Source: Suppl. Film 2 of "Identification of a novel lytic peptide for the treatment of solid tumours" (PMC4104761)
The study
The authors designed Cypep-1, a positively charged synthetic peptide of 27 D-amino acids, and test what it does to cancer cell lines, normal human cells, artificial membranes and mouse tumours.

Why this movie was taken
It follows the time course of the peptide's action on living cells. A monolayer of 4T1 mouse mammary carcinoma cells, stably expressing the red fluorescent protein dsRed from a lentiviral vector, was given 20 µg/ml Cypep-1 and observed immediately by time-lapse confocal microscopy at 37°C and 5% CO2. The experiment was planned to last 3 hours. Red is dsRed made by the cells; brightness differs from cell to cell. There is a single panel, showing only the red channel, with no printed clock or scale bar. The frame interval and the exact time covered by the 65 frames are not stated. A companion film shows 4T1 cells without dsRed.

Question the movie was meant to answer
What, if anything, happens to the cells and their dsRed signal over time after the peptide is added, and when?

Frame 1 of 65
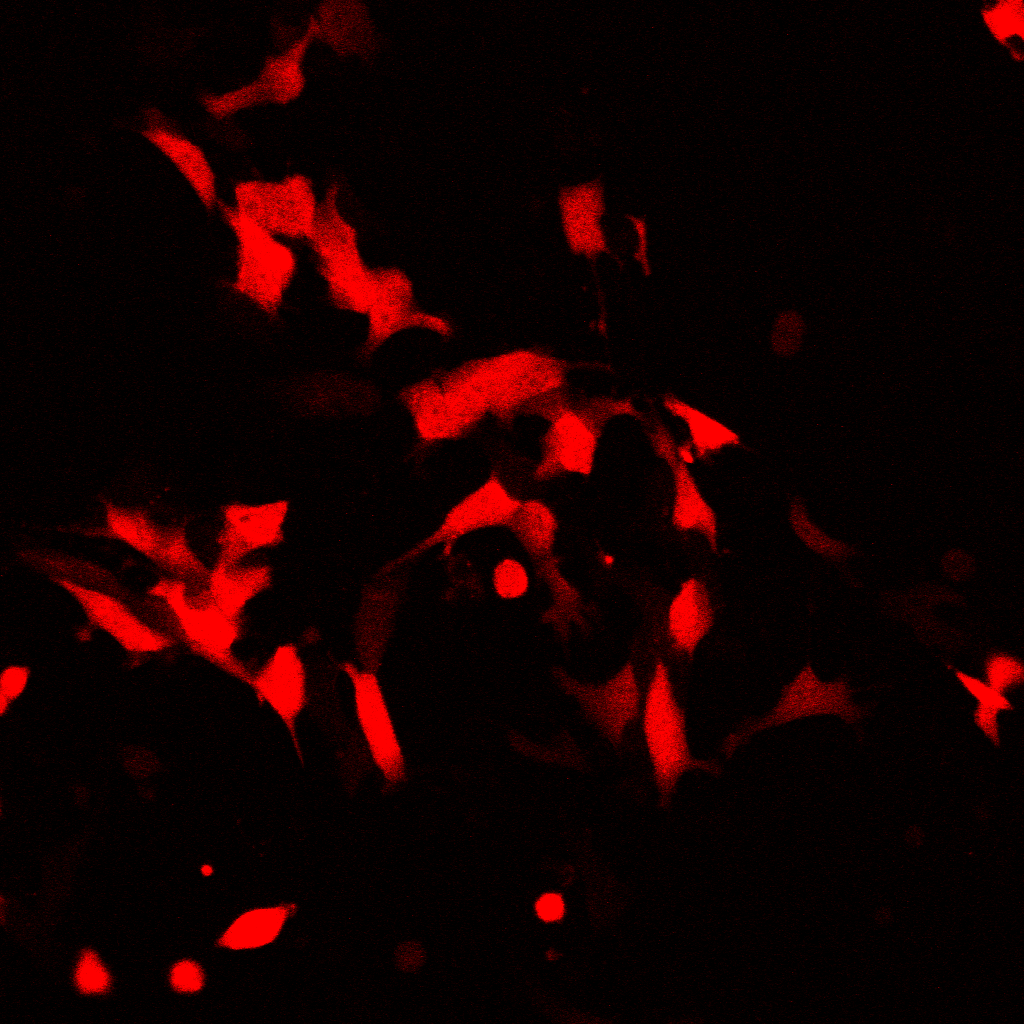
These 4T1 mammary carcinoma cells make dsRed from an integrated lentiviral gene, and the protein serves here as a marker of whether each cell can hold its contents. DsRed is a soluble tetramer of roughly 110 kDa, too large to cross an intact plasma membrane, so a healthy cell keeps it while actin and adhesions hold the cell spread. The experiment challenges that barrier with Cypep-1, whose positive charge should draw it to anionic lipids and sugars, which many cancer cells expose more of in other work; its D-amino acids resist proteases. Membrane rupture should empty cells of dsRed, whereas apoptosis would more likely shrink and bleb them while they still hold it at first.

At this first time point most labelled cells appear intact: they are spindle-shaped or polygonal, keep thin processes and contacts with neighbours, and are filled with dsRed to sharp edges, with no obvious haze of leaked protein around them. A few are compact and round, perhaps dividing, loosely attached or already dying. Dim cells probably express less dsRed or lie partly out of focus, and the dark gaps may hold non-expressing cells of the monolayer. The brightest cells look saturated, so small early losses from them could go unseen.

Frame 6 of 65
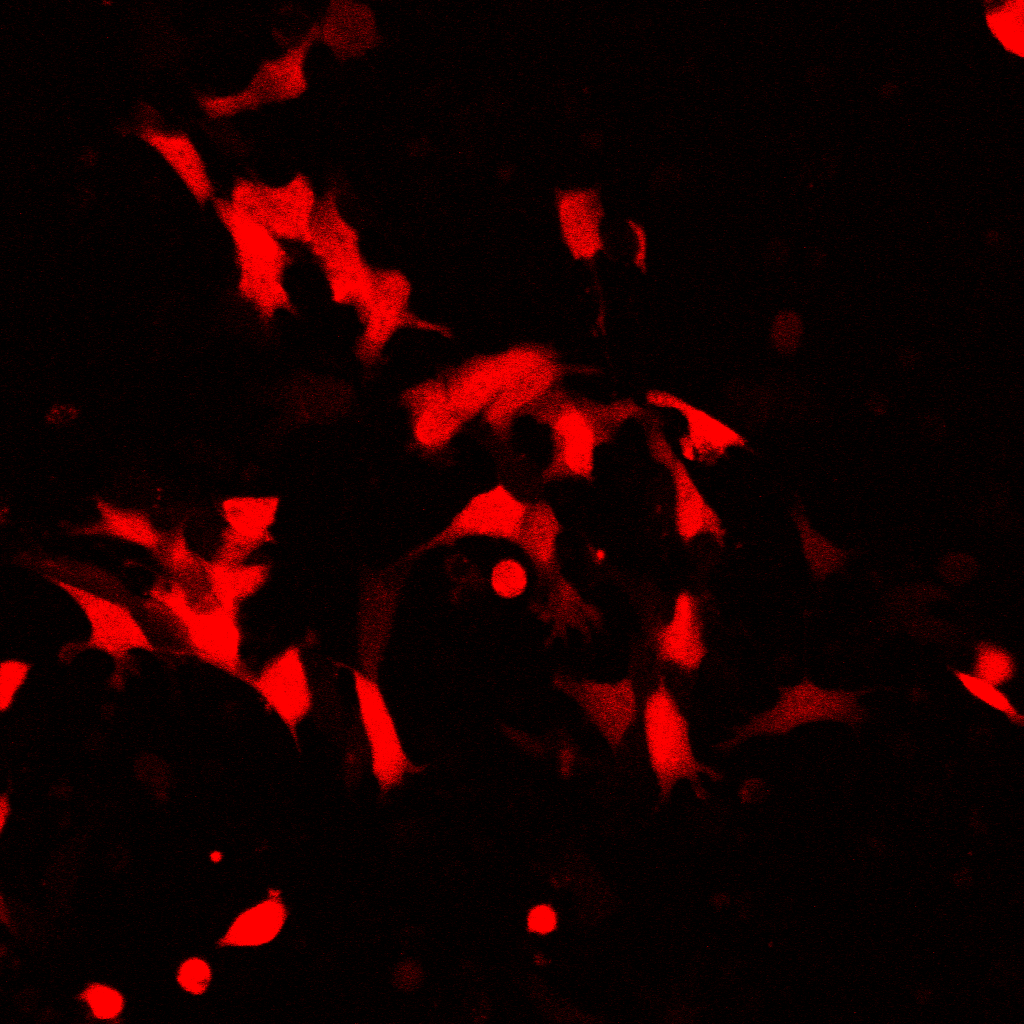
The 4T1 cells are still holding their dsRed and still moving, so their membranes remain tight to this large protein and their actin machinery still has energy. No labelled cell empties or bursts over these frames. The changes are gradual: a dim cell beside the round central cell spreads finger-like protrusions, a cell in the left cluster broadens from a spindle to a triangle, and a branched cell at the far right draws into a simple spindle. This looks like ordinary protrusion and retraction, though early cytoskeletal stress from Cypep-1 could look similar. Smaller pores that pass ions but not dsRed would also go unseen.

Meanwhile faint round bodies gather in the dark areas. The companion transmitted-light film, which shows this same field, resolves them as rounded, often granular cells and debris; dark bodies there roughly double in number, from about 55 to 120, by frame 6 while the attached sheet stays in focus. They are probably detached, dead or dying cells settling out of the medium. The movie cannot say whether Cypep-1 killed them or they were dead beforehand. The brighter round cells near the bottom also shift position, which fits loose attachment.

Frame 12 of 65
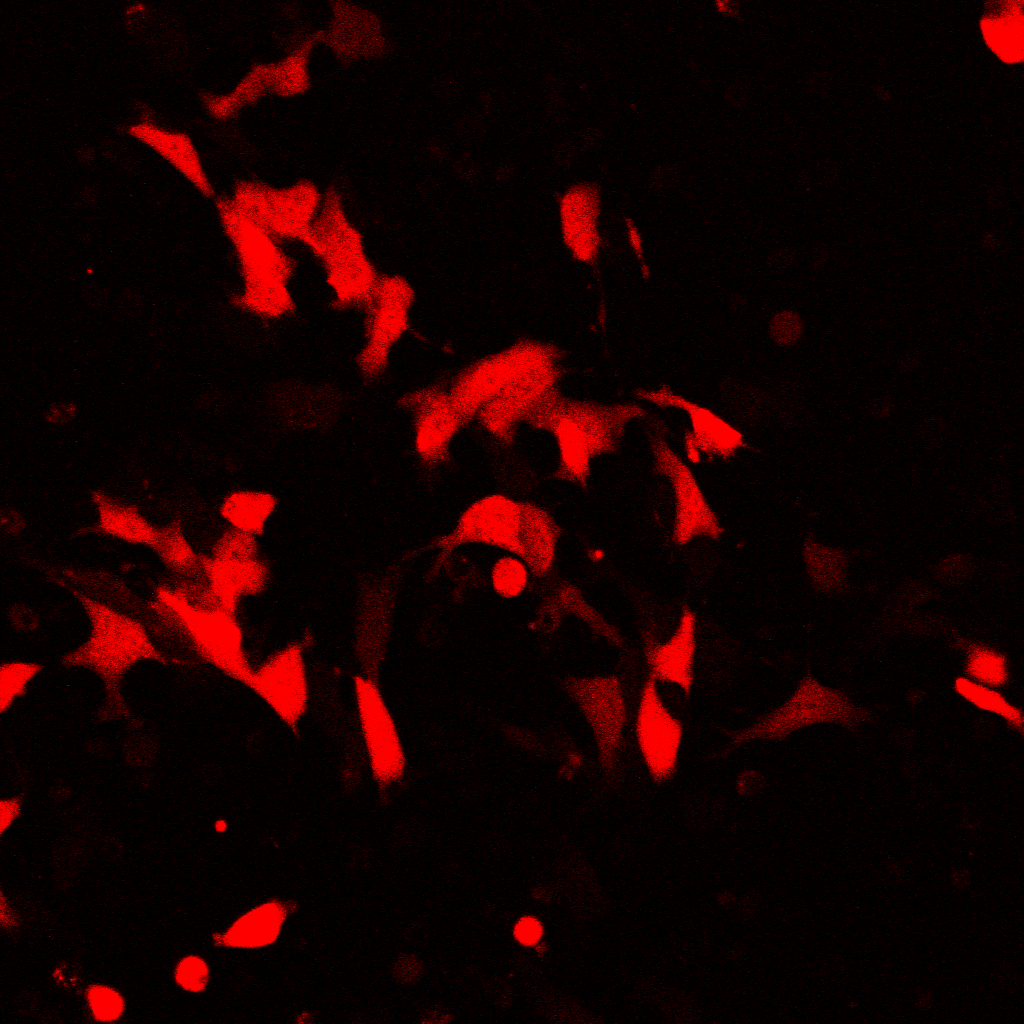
The 4T1 cells still keep their dsRed: none empties or dims abruptly, so no labelled cell has yet opened a hole large enough for the tetramer. What changes is shape. Several cells pull in processes and smooth their outlines. The angular cell above the round central one becomes a dome, and its dimmer neighbour also rounds. A squarish cell in the upper field turns oval, the lowest cell of the upper-left chain withdraws its long process, leaving a faint thread, and a spindle at lower right loses its branched tail. Contraction outweighing adhesion would do this.

Other cells still extend. The dim fingered cell swaps its fingers for one long arm toward the lower-right cells, and a left-cluster cell spreads further. Such active, mixed behaviour fits normal migration, though early stress from Cypep-1 could add to the retraction; without an untreated control the movie cannot separate them. A speckled body now near the bottom-left round cells is possibly drifting debris from a dead cell.

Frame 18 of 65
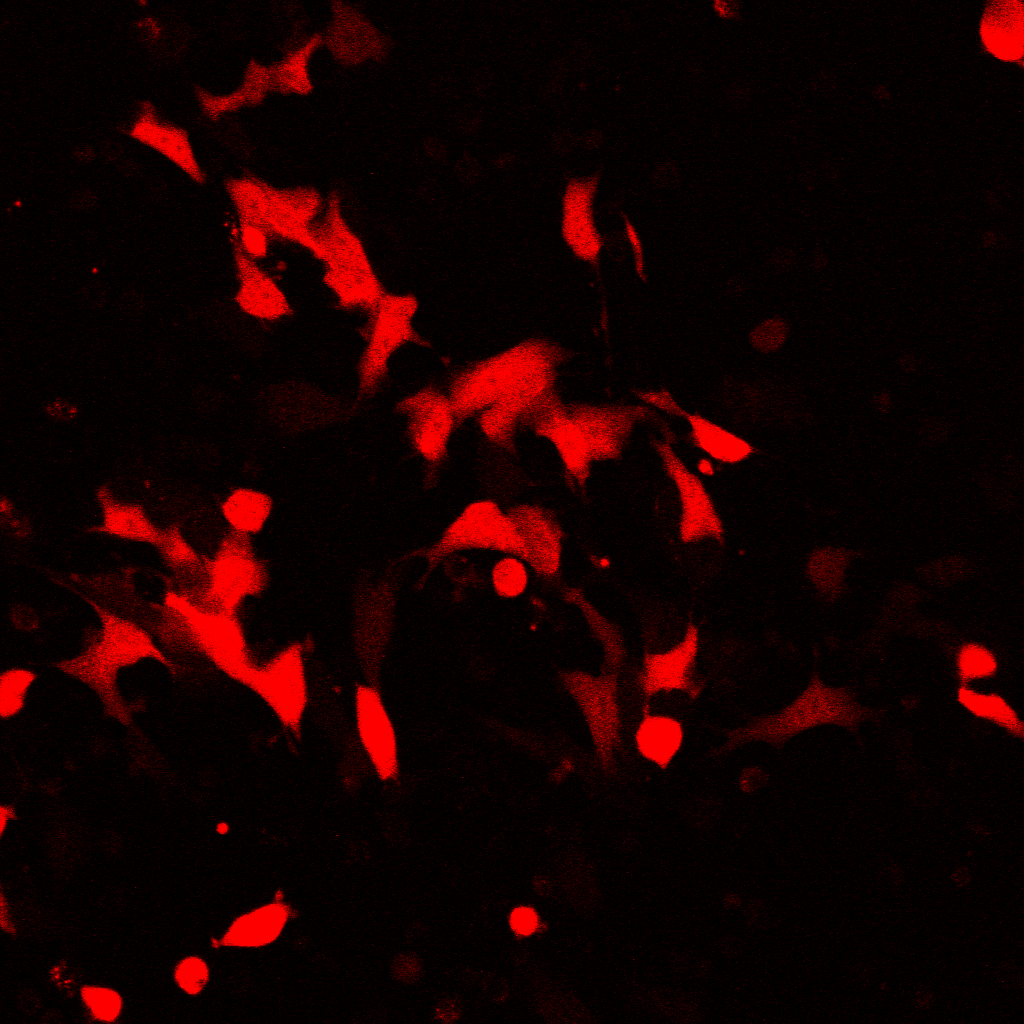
The first lysis appears in the upper-left chain. The cell in the upper part of its long lower-left arm is full of dsRed through frame 16 and has lost most of it by frame 17, leaving bright specks, a faint residue and one compact body that is still filled. The lower cell of the same arm stays bright, so it is a separate cell. Loss within a single frame, without visible blebbing first, suggests that the plasma membrane opened holes large enough for the tetramer, and the leaked protein would dilute quickly in the medium. In the companion transmitted-light film of the same field, this cell sharpens into a smooth oval over frames 14-16, then turns dark and granular in place at frame 17, which argues against simple retraction. The compact body may be a bleb that resealed, or part of an overlapping cell. Cypep-1 is a plausible cause, but one cell without a control cannot prove it.

Elsewhere cells keep their dsRed. The lower cell of the lower-right pair shortens from a spindle into a sphere, which could be mitotic rounding or loss of adhesion. The cell above the round central one, a dome earlier, spreads back to a peak, so its rounding was reversible and probably ordinary motility.

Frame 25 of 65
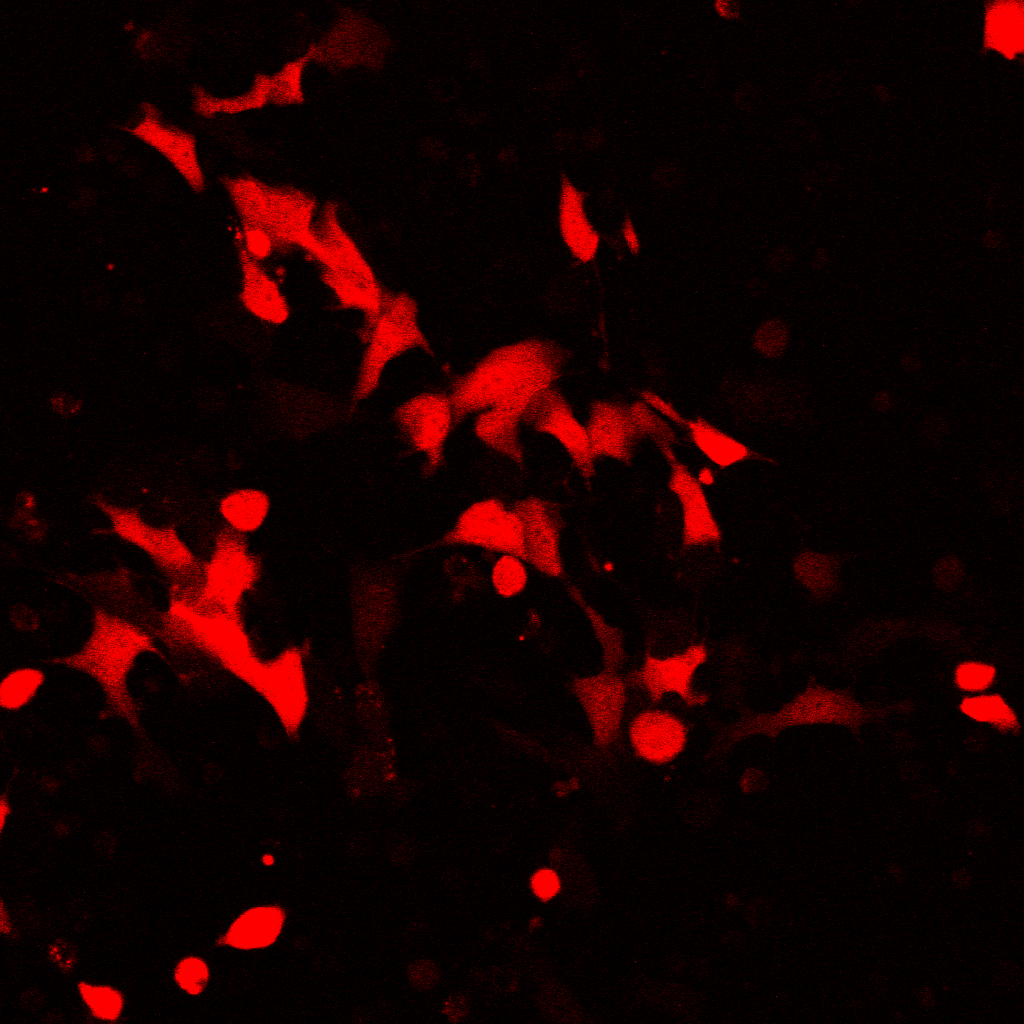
A second cell loses membrane integrity: the spindle cell below the dim, elongated one empties its dsRed. It stays bright and sharply outlined through frame 20, is much dimmer at frame 21, and by frame 22 is a faint, speckled ghost. Neighbours keep their signal, which argues against bleaching or focus drift. Its bright outline loses about a tenth of its area between frames 17 and 20 without blebbing, so it contracts and then probably opens holes big enough for the tetramer, as in lytic, necrosis-like death. Saturation could hide an earlier slow leak. The remaining specks may be dsRed held in lysosomes or aggregates; tetrameric DsRed does aggregate in other mammalian cells (PMC5342341). As in the upper-left chain, where the specks and compact body still hold dsRed, the loss takes only a frame or two.

The sphere at lower right loses its pointed tail and widens by about 12% in diameter between frames 21 and 25, while its dsRed dims from saturation. In the companion transmitted-light film its smooth interior turns coarse and dark from about frame 22. This suggests swelling as ions and water enter through holes too small for dsRed, though mitotic rounding or lifting off remains possible. Most other labelled cells remain filled, so sensitivity varies from cell to cell.

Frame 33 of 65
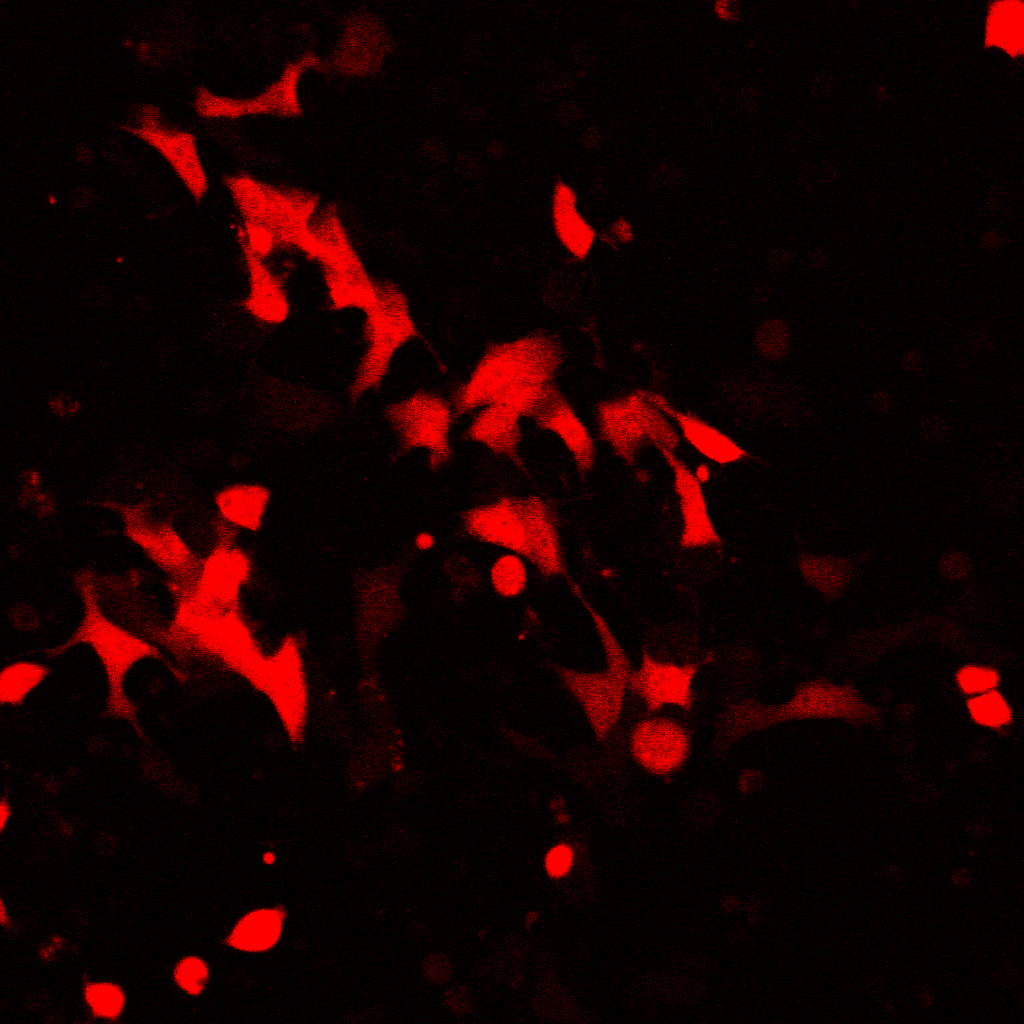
The 4T1 cells mostly keep their dsRed here, and no further labelled cell clearly empties, so lysis is still sporadic, not a wave through the culture. The emptied spindle stays a faint, speckled ghost.

The cell above the round central one retracts its long, thin process and narrows, while its dimmer neighbour keeps its place beside it. By frame 29 a small dsRed-filled bead sits near the path of the process, and it enlarges through frame 33. Probably the process broke and its membrane resealed around cytoplasm, with later swelling or a focus change. The small spindle fragment in the upper field becomes a dimmer, lumpy body, suggesting local breakdown or partial leakage. The large sphere at lower right widens by only about 3% in diameter and dims by roughly an eighth without emptying, in the direction expected if slow swelling dilutes its dsRed, though focus or slight leakage could contribute.

Other cells still move: the round cell atop the left cluster becomes angular. In the upper-left chain, the lower cell, which survived the lysis of its neighbour on the same arm, re-extends toward the rest of the chain.

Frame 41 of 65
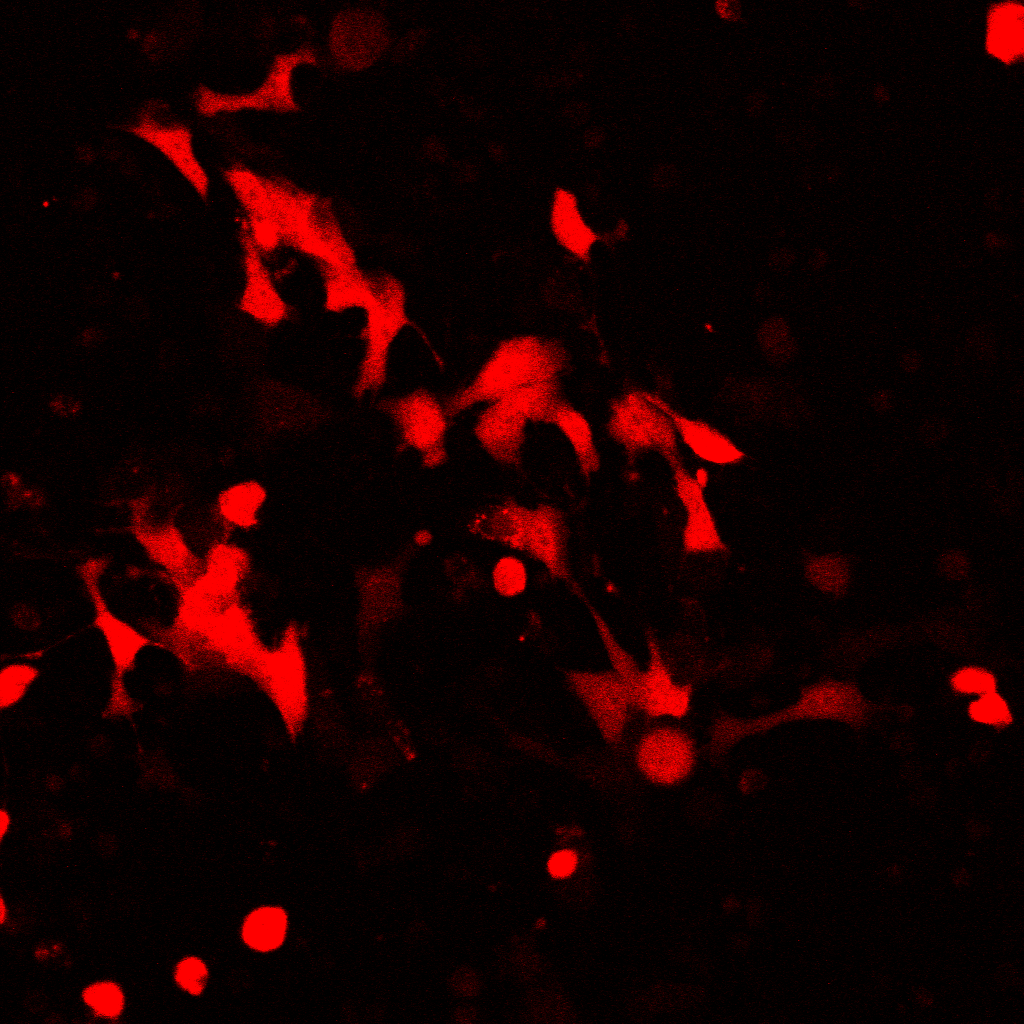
A third lysis occurs among the 4T1 cells, in the brighter, left-hand member of the pair above the round central cell. It is full of dsRed at frame 34 and a dim, speckled ghost by frame 35, while its dimmer right-hand neighbour stays filled through frame 41. Soluble dsRed would drain from one continuous cytoplasm, so an intact membrane must separate the two, in line with the brightness step already seen between them. The sharp boundary and filled neighbours argue against bleaching or focus loss. The cell had been narrowing before it failed but did not bleb, and it leaves bright specks that may be lysosomal or aggregated dsRed, as in the earlier ghosts. This fits sudden membrane failure after contraction, plausibly from Cypep-1.

The large lower-right sphere is nearly steady: it widens by only 1-2% and dims by about 4%, which fits swelling that has almost stopped, with little or no loss of dsRed. The spindle near the bottom rounds up while holding dsRed, and the branched left cell narrows, so contraction or detachment continues without leakage. Most labelled cells remain filled.

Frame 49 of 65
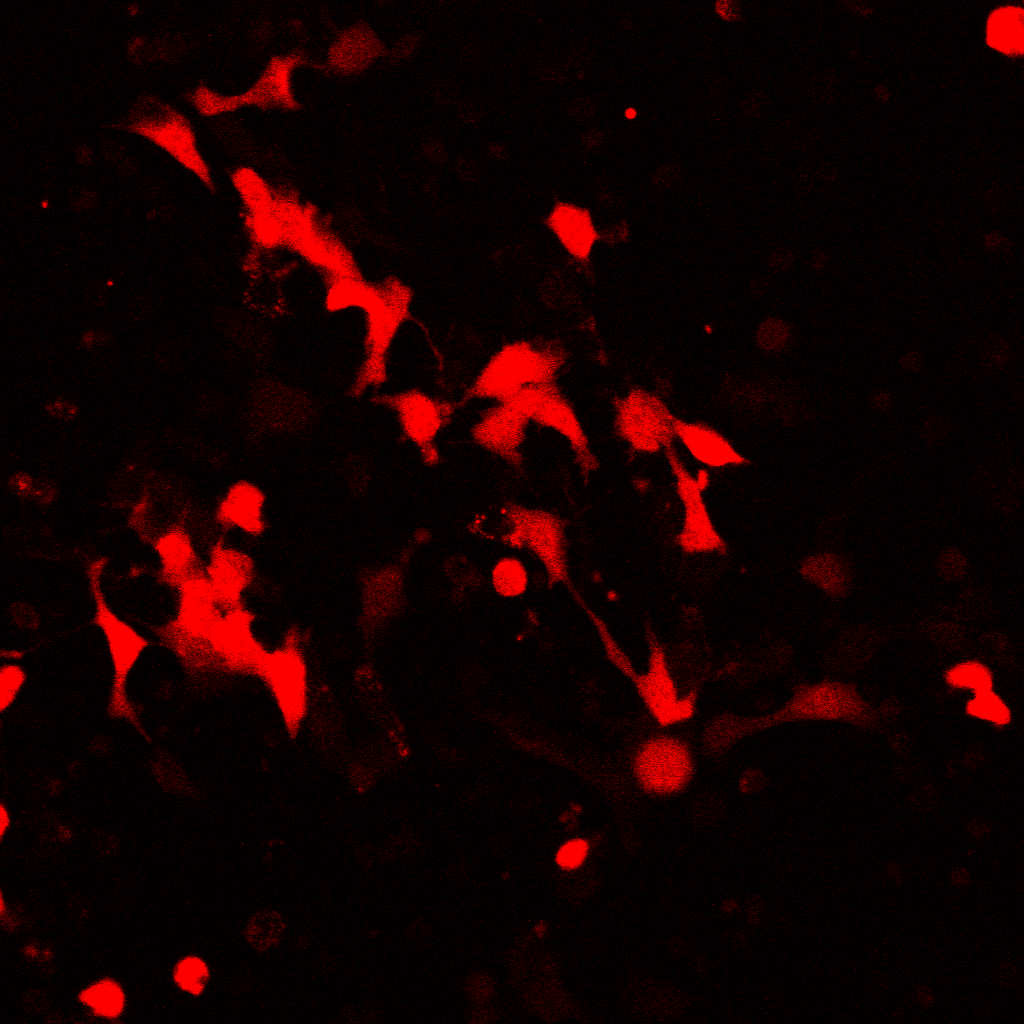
Lysis among the 4T1 cells clusters here: three empty their dsRed within four frames, as many as in all the frames before. The large round cell near the bottom, which re-expands slightly over frames 41-45, is full at frame 45, partly emptied at 46 and a faint, speckled body by 47. The lower cell of the upper-left chain is filled at 47 and only scattered specks at 48. This cell had re-extended earlier, so a motile cell can fail abruptly. The triangular cell above the large sphere loses about a fifth of its area over frames 42-48, holds its dsRed through 48, then empties at 49, leaving only a very faint residue. The companion transmitted-light film of the same field shows it turn dark and granular in place, so it ruptured and did not detach.

Filled neighbours rule out general bleaching. The delayed, unsynchronised failures would fit membrane damage from Cypep-1 that builds up until each cell reaches its own limit, perhaps set by peptide binding and repair capacity, but with six events the clustering could be chance. The triangle's narrowing shows that contraction can precede loss. The left cluster also contracts, while the large sphere stays filled.

